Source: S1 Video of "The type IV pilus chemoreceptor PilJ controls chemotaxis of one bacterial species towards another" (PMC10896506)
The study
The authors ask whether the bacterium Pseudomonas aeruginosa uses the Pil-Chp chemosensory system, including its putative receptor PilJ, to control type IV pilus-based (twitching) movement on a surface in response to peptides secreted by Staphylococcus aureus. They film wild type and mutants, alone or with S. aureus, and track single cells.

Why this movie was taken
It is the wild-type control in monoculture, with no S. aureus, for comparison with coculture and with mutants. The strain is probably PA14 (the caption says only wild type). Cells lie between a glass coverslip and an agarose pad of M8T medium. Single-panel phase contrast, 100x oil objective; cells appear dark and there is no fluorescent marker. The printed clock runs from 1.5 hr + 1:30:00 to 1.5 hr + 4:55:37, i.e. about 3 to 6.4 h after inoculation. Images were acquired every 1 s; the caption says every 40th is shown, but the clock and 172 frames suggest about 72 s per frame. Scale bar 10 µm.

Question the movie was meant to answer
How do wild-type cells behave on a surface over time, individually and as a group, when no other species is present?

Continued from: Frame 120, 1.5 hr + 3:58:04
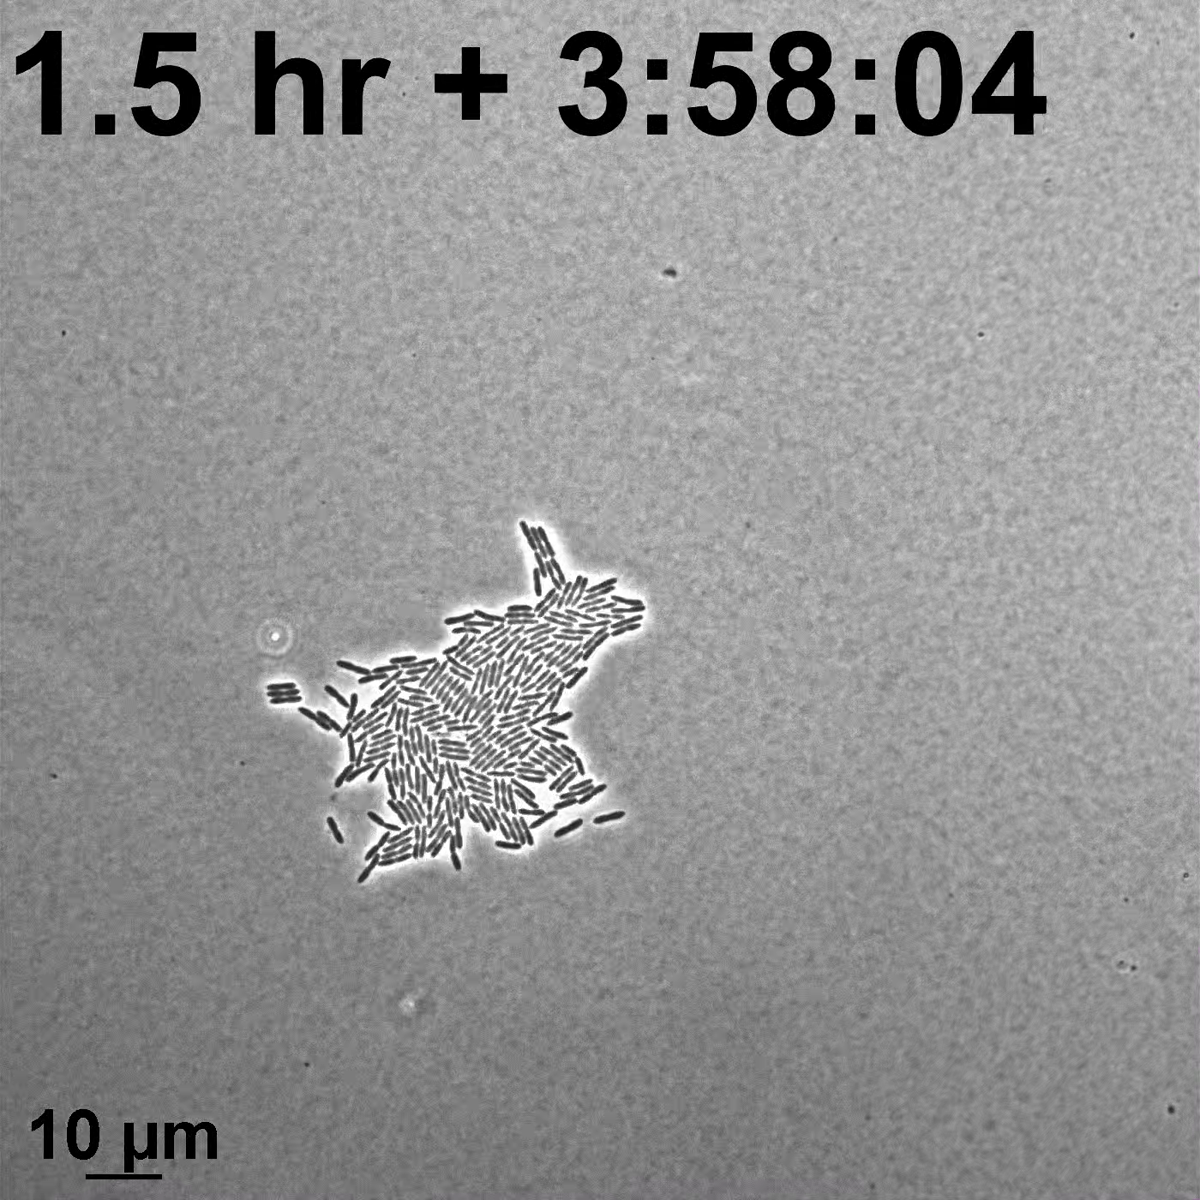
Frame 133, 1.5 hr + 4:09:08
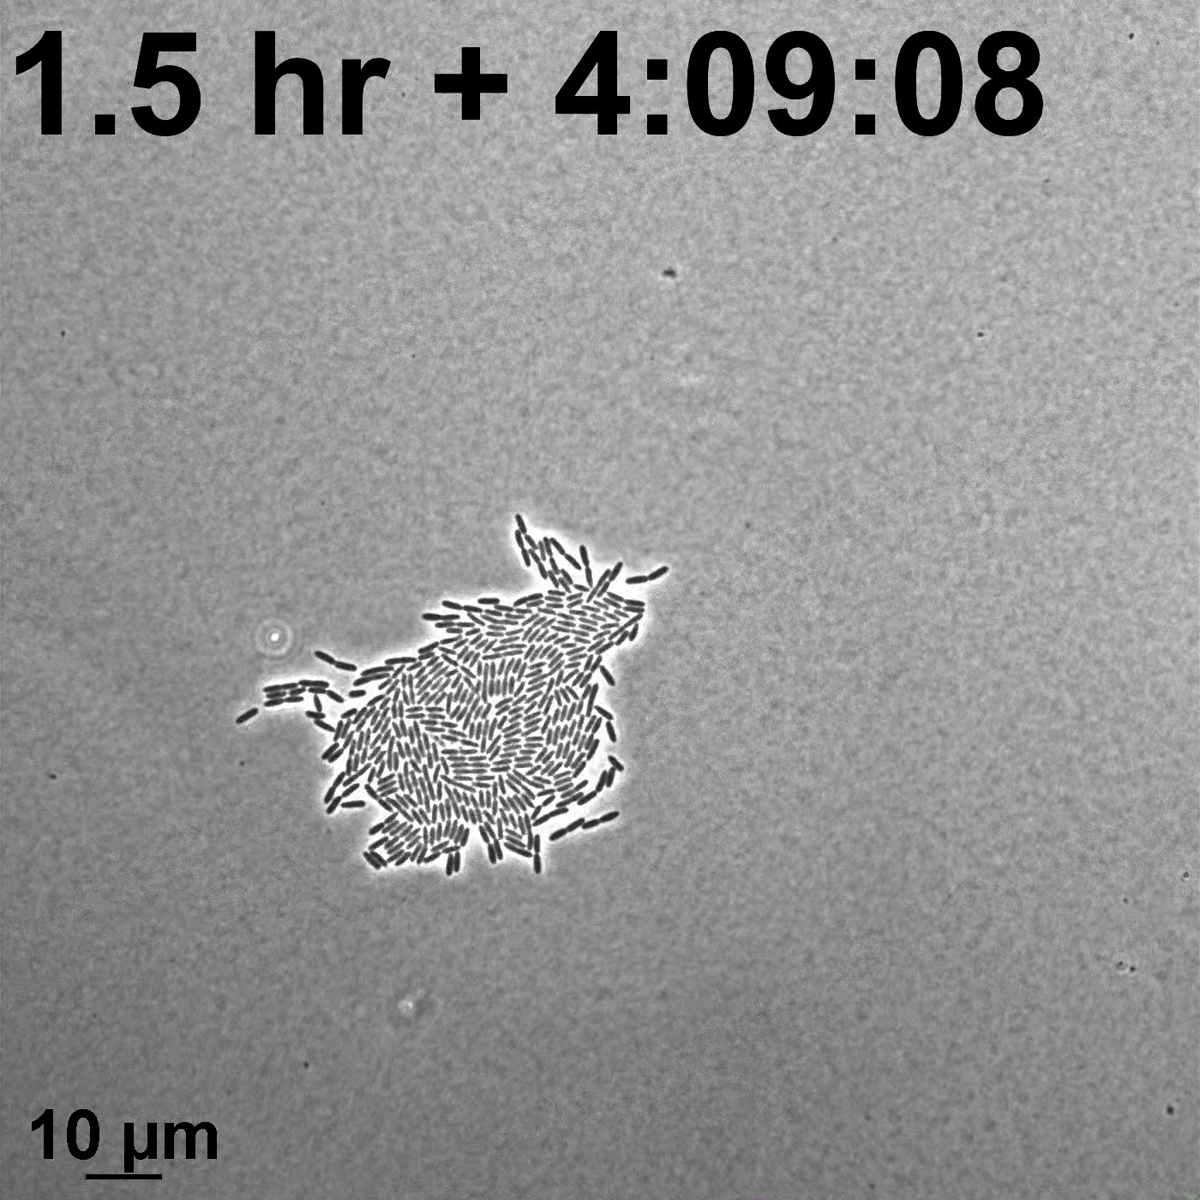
The *P. aeruginosa* colony rounds up as its multiplying core spreads into the notches between arms. Cell-covered area rises by about 20% over these 11 min, close to the 18% that a 45 min doubling time predicts, and the concave side between wedge and flank arm bulges out by roughly 5 µm. Growth pressure probably drives most of this filling.

Edge rods still move in bursts. A rod appears beyond the shoulder between front arm and wedge between 4:02:50 and 4:03:37, then hardly travels; by 4:09:08 it looks like two short rods end to end, probably division. The front arm itself loosens into a fan with little advance, so aligned rods there separate without travelling together.

The trio raft keeps elongating but stays in place until colony rods reach its rear by 4:06:45, so its independence was also temporary. By 4:09:08 another rod lies a few micrometres beyond it, probably after twitching past, though its path was not captured. Near the former narrow tip, the lone rod swings about 60° and shifts some 2 µm toward the colony between 4:03:37 and 4:04:25, rests, and is no longer separate by 4:06:45. It therefore seems to rejoin partly by its own movement, not only because the spreading colony overtakes it. Departure and return continue alongside growth, with no shared heading.

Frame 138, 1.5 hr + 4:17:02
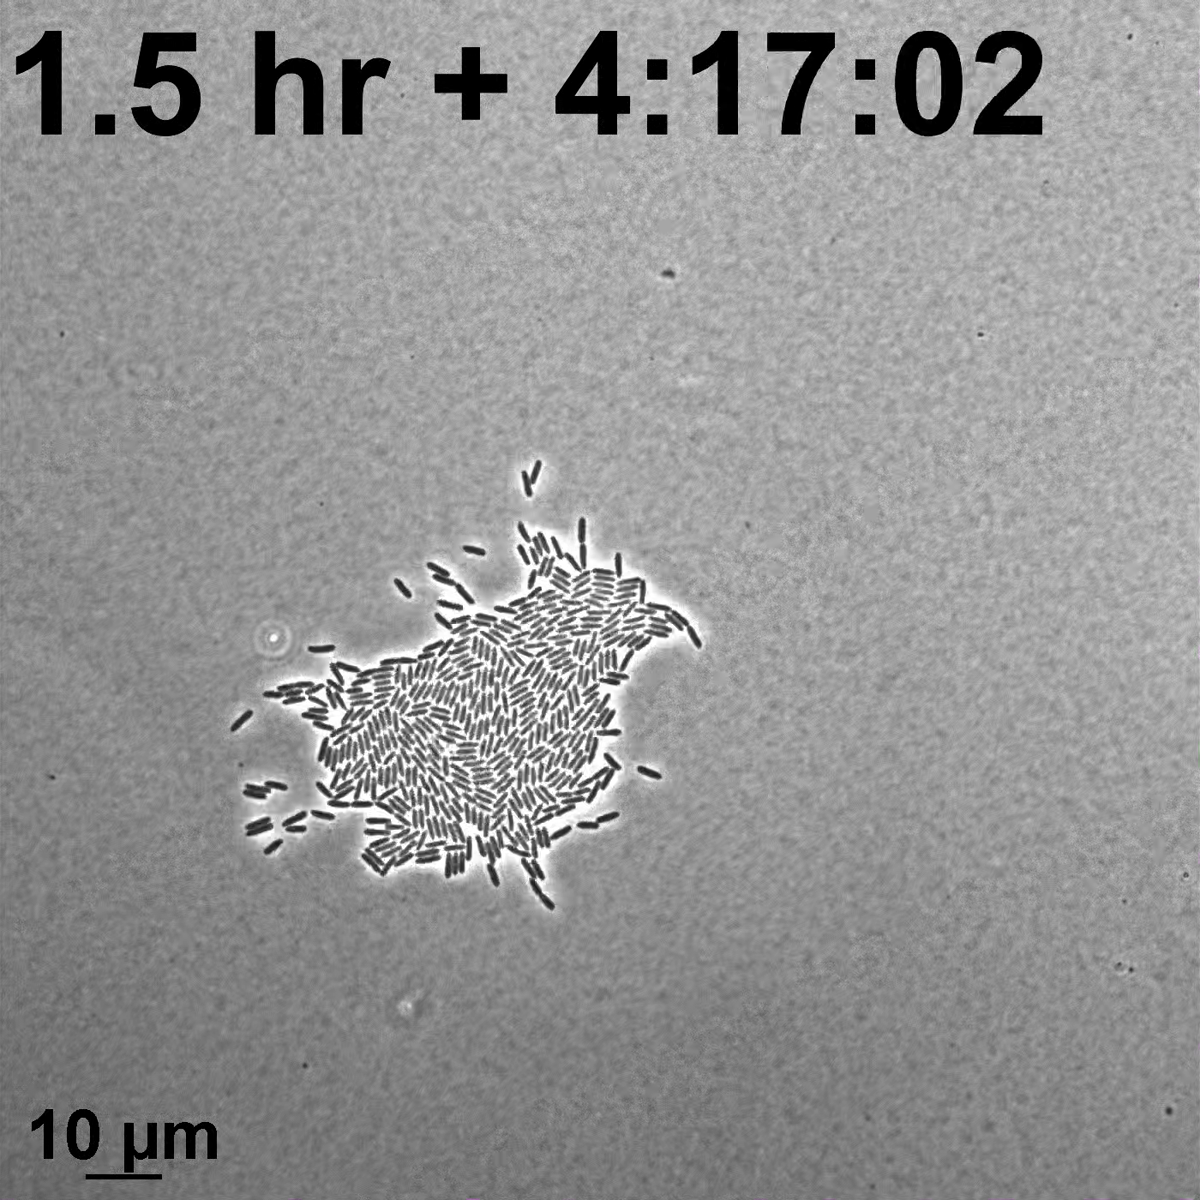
Departure now outpaces recapture: *P. aeruginosa* rods peel off around most of the colony edge, so the rounding-up I described was brief. Little changes until 4:12:19. By 4:17:02 roughly a dozen rods lie apart, most having left after 4:15:26. Between the trio raft and the former narrow tip, rods bunch at the edge by 4:15:26, then scatter singly and in small groups up to about 10 µm out. The trio itself splays apart.

Beyond the front arm, one rod is free by 4:16:14 and a second has joined it in a V by 4:17:02. Division cannot supply a full-length partner in 48 s, so it probably twitched there at several micrometres per minute. The wedge sends out a curved file, and a rod leaves the flank arm.

A 45 min doubling time adds only about 13% biomass here, so pilus retraction best explains this. More rods may have become motile, perhaps through surface-induced cAMP signalling, or cohesion may have weakened. Scattering on several sides argues against one external cue, though a colony-made outward gradient remains possible.

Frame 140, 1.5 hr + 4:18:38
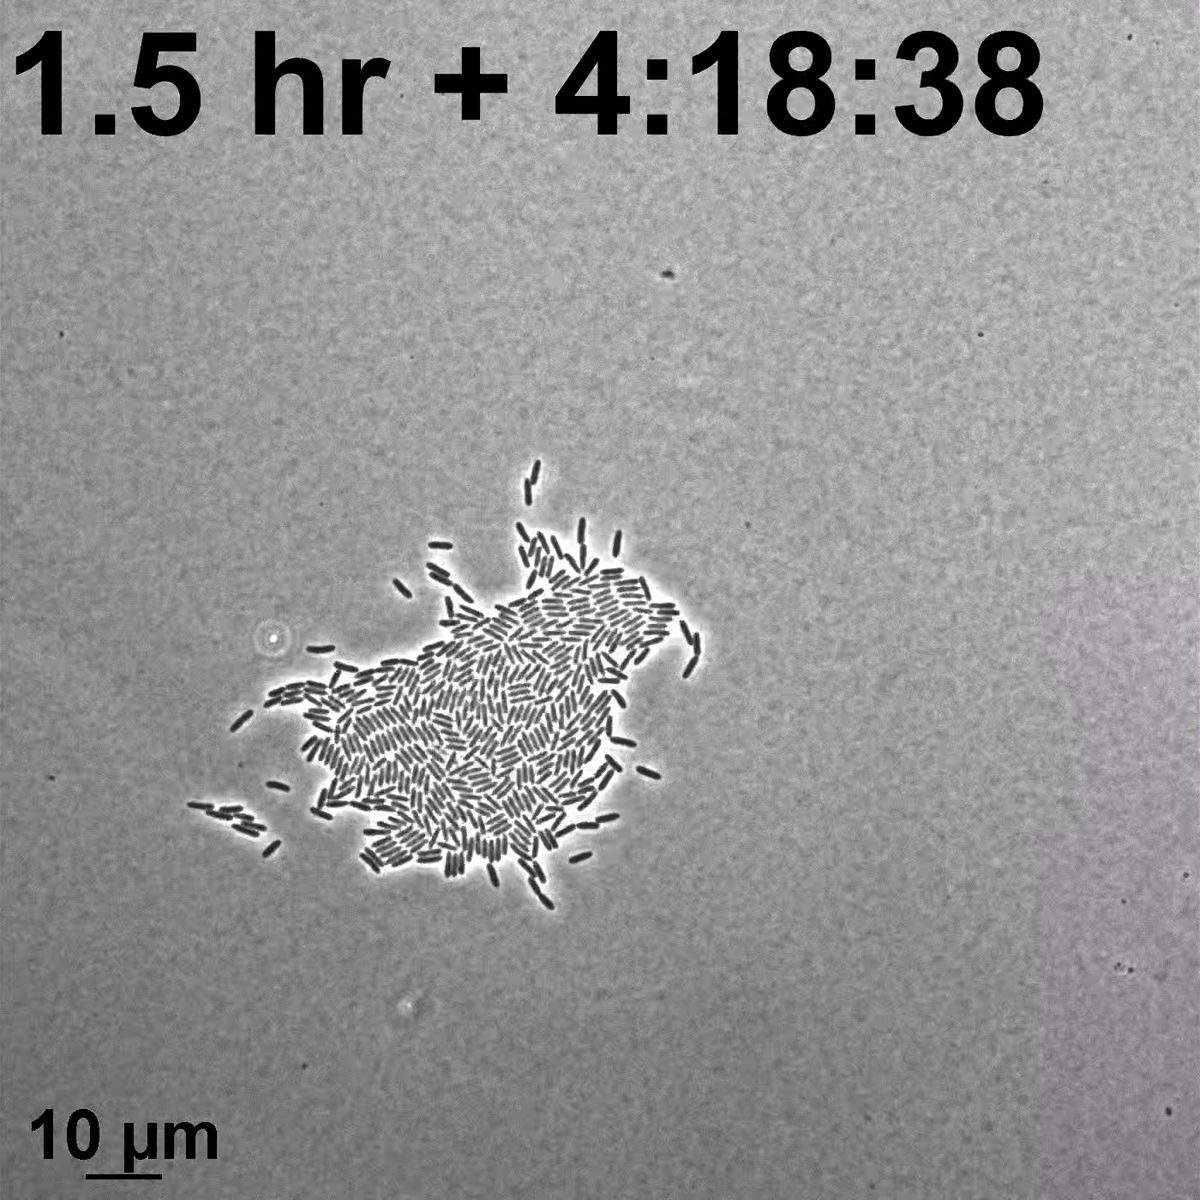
Scattered *P. aeruginosa* rods now regroup and move together. Outside the edge between the trio raft and the former narrow tip, about six rods from separate small clusters converge into one staggered, aligned raft, which heads away from the colony. Its front gains about 5 µm by 4:17:50 and 2 µm more by 4:18:38, when it is tightest, while two neighbouring rods stay behind. A 45 min doubling time allows only about 2% elongation here, so pilus retraction is the likely engine. Lateral adhesion, or a shared polymer trail, may align the rods; a common outward signal is possible but unproven.

Other cells act separately. Beyond the front arm, one rod of the V backs about 3 µm toward the colony, then regains part of that distance, consistent with pole reversal. The wedge's curved file holds until 4:17:50, then its leading rods swing away and break contact, and another rod appears free near the flank arm. Departure thus continues, but isolation can end in a new raft as well as recapture.

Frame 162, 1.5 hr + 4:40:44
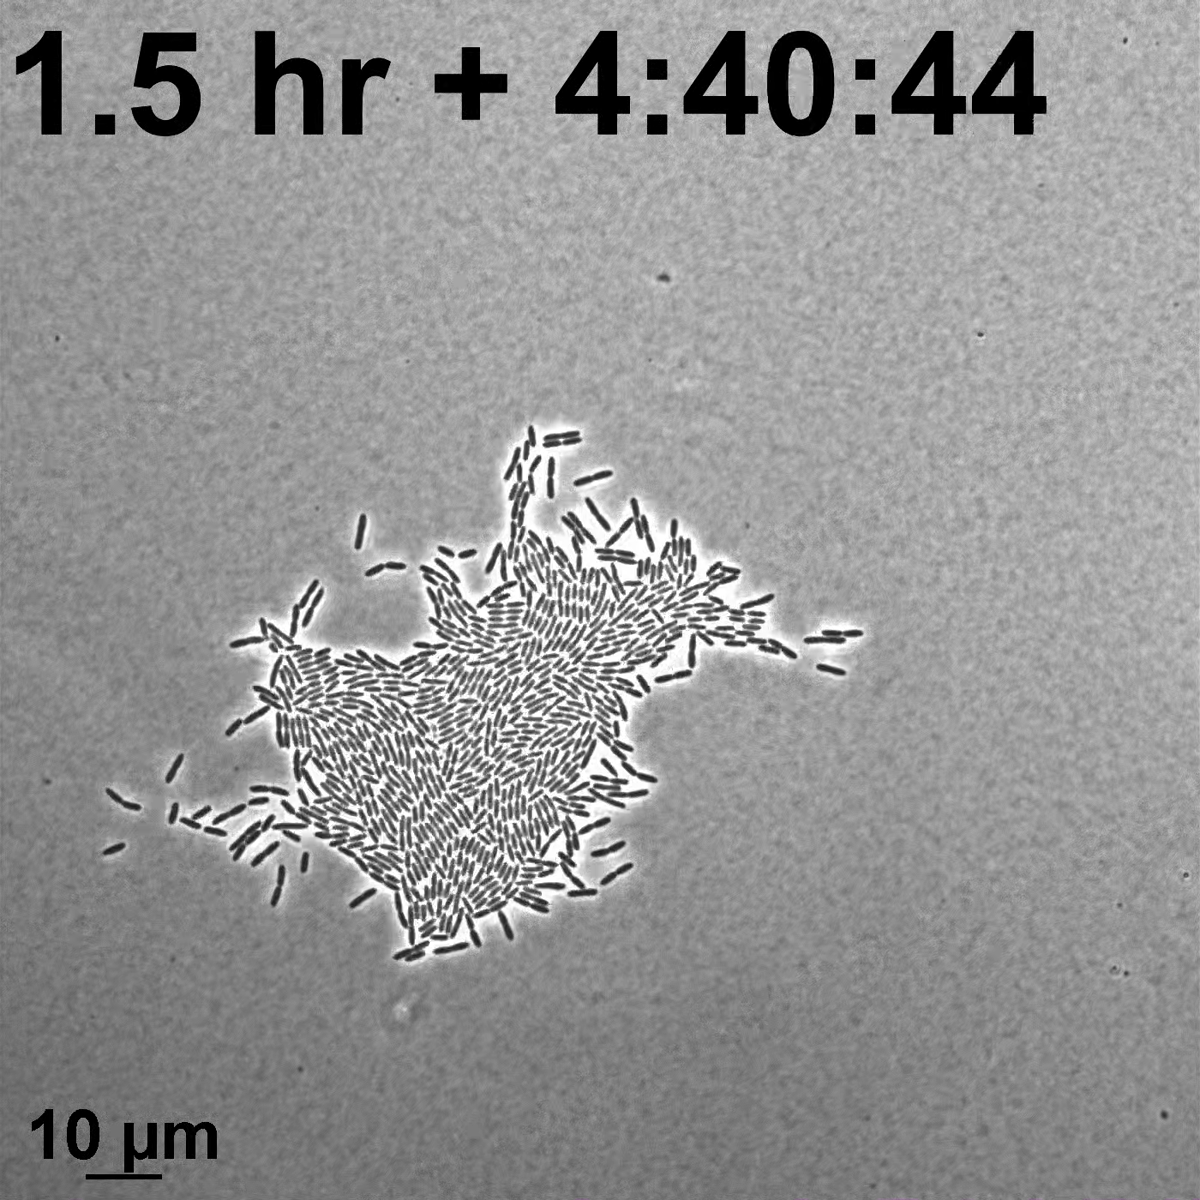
*P. aeruginosa* edge cells now stream outward as attached arms, while the core keeps multiplying. The wedge becomes a tapering arm of mostly aligned rods. Its attached front gains about 15 µm in 22 min, and a few rods leave ahead of it, mostly after 4:33:35. Cell-covered area rises by roughly half, at least the 40% expected at a 45 min doubling time, so growth probably pushes from behind, with pilus retraction pulling at the front.

The six-rod raft breaks up almost at once. By 4:19:25 its two leading rods have gone about 2 µm farther side by side, leaving the other four behind; by 4:20:13 the leaders splay into a V and stop. Rods behind then form a broken stream, so the regrouping I described was brief. Beyond the front arm, the V hardly travels until colony rods reach it around 4:30:27. They form a short column by 4:33:35 that stretches into a thin file, then splays at its tip. Trail-following could recruit them, but the movie cannot show it.

Between side branch and front arm, a rod moves about 9 µm in steps between 4:26:31 and 4:30:27, then stays put for 10 min. Inside, rods align over wider patches, probably from growth under crowding. Arms still spread in several directions.

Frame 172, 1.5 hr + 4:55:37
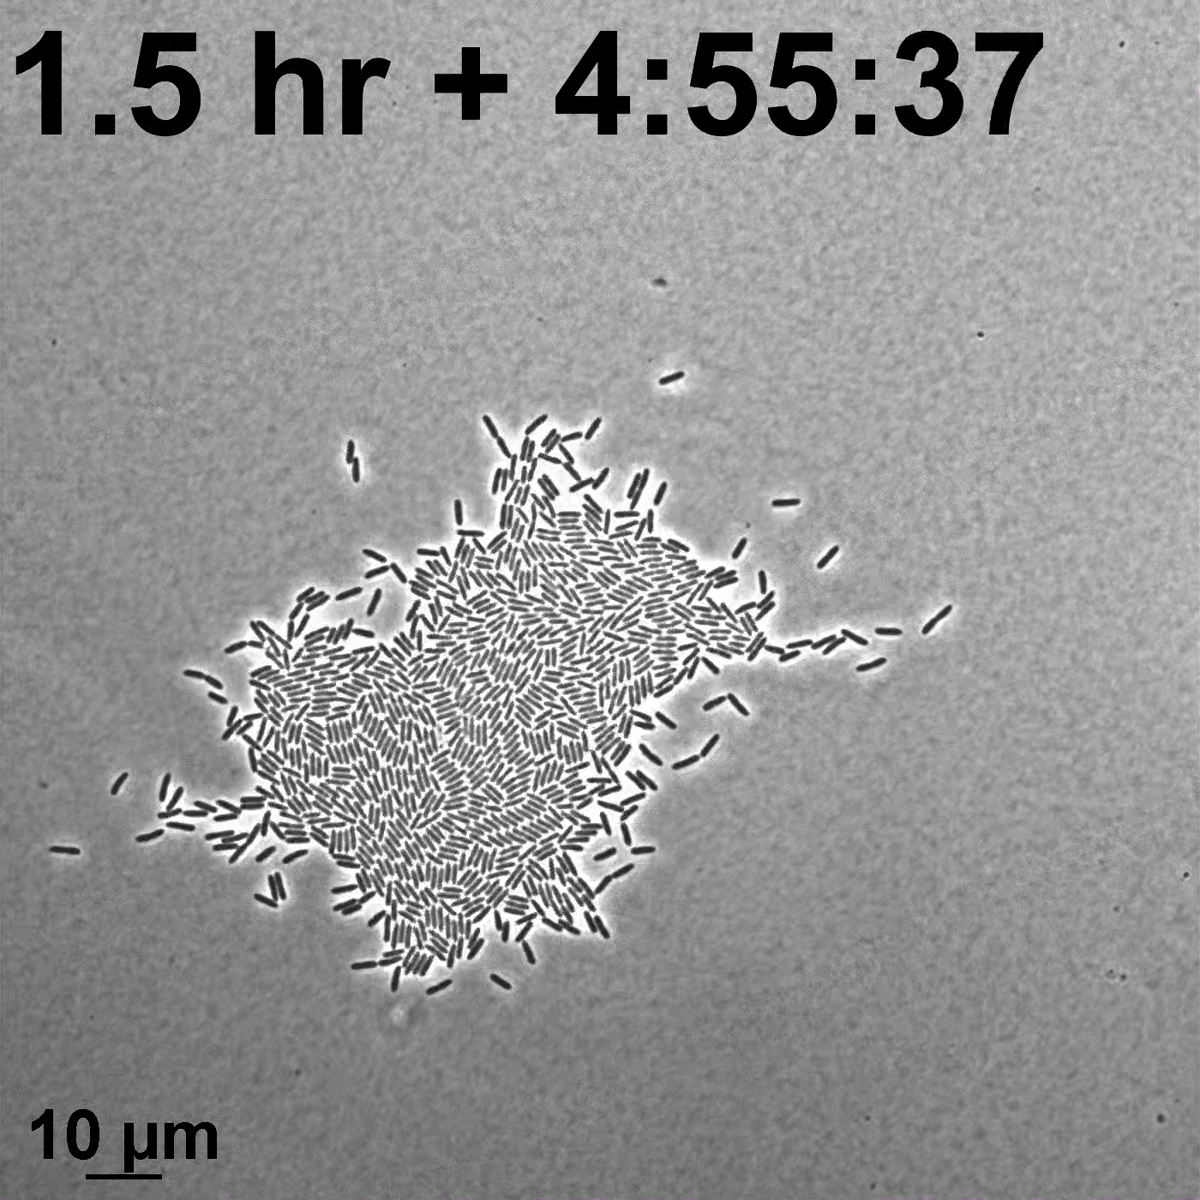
*P. aeruginosa* now expands on two scales: the dense core fills the bays between arms, while a few edge rods scout well ahead. A 45 min doubling time predicts about 26% more biomass over 15 min, and the colony fills in most between front arm and wedge. Individual rods remain resolvable throughout, so growth still appears to spread one layer sideways.

The scouts move in bursts. Beyond the left-flank stream, a rod apparently jumps about 7 µm by 4:42:20, then rests. The rod between side branch and front arm waits until 4:46:34, travels about 9 µm by 4:52:52, then stops. Another appears about 12 µm beyond the front arm by 4:52:52. Twitching is the likely engine. The wedge's tip becomes a nearly end-to-end file, perhaps following a polymer trail, with one rod ahead.

By the end, wild-type cells alone have gone from cohesive growth to intermittent dispersal in several directions, with no sustained shared heading.

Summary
*Pseudomonas aeruginosa* expands here by growth, which pushes sisters outward, and by movement of edge rods, probably through type IV pilus retraction. Pili themselves are not visible. At 1:30:00 about 20 rods form one microcolony. They double roughly every 45 min, and until about 2:05 the group mainly elongates, divides and aligns. From 2:07 edge rods make abrupt steps too large for elongation, although released growth strain could explain some. At 2:29:09 a rod darts out and slides back within a minute, which elongation cannot do. By 3:15:24 rods peel from several edges, and at 3:21:25 one lies alone. Between 3:32:58 and 3:35:20 a free rod with no neighbours to push it travels about 5 µm, so twitching becomes the better explanation. Departures are at first mostly brief, because the spreading colony reaches cells or they move back. A three-rod raft breaks free by 3:55:42, then stalls. Between about 4:15 and 4:17 roughly a dozen rods scatter, and some briefly regroup into a raft. By 4:55:37 a dense core, apparently one layer thick, holds hundreds of rods, surrounded by files, small groups and scouts on most sides.

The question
The movie answers the question partly. It shows clearly that, without another species, wild-type cells first stay together (1:30:00 to 2:20:07), then loosen (3:15:24), release single rods (3:21:25) and a raft (3:56:29), and finally scatter around much of the edge (4:17:02 to 4:55:37). Individuals move in bursts separated by pauses; groups form and dissolve. No shared heading persists, as expected of a control with no *S. aureus* to approach, although self-made gradients remain possible. It cannot show whether PilJ or Pil-Chp controls any of this, or how coculture differs. This is one colony, and some departures fell between frames.

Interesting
1. Departure rises abruptly near 4:15 to 4:17, after hours of mostly brief exits. Rods may become motile through surface-induced cAMP, or cohesion may weaken with crowding or nutrient use. I am confident of the rise in this colony, not of its cause. A cAMP reporter, replicate colonies and varied nutrients or starting density would help separate these.

2. Rods extend from the wedge in a nearly end-to-end file (4:55:37). Surface polymer left by leaders could guide followers, but pole-to-pole contact or growth along the file could also produce it. The file is clear; trail-following is a guess. The likely polymer depends on the strain: PA14, probably used here, relies on Pel, whereas Psl dominates in PAO1 [PMC7484184]. Mutants lacking the polysaccharide this strain uses, stained trails and full-rate tracking would test it.

3. Core rods at 4:55:37 look shorter than scouts, very roughly 2.6 against 3.5 µm. Crowding or local nutrient depletion may shorten cells at division, or longer cells may leave more readily. My confidence is modest, since only a minority of core rods could be outlined cleanly and phase halos distort outlines in dense areas. A membrane dye with lineage tracking would give true lengths and show which cells depart.

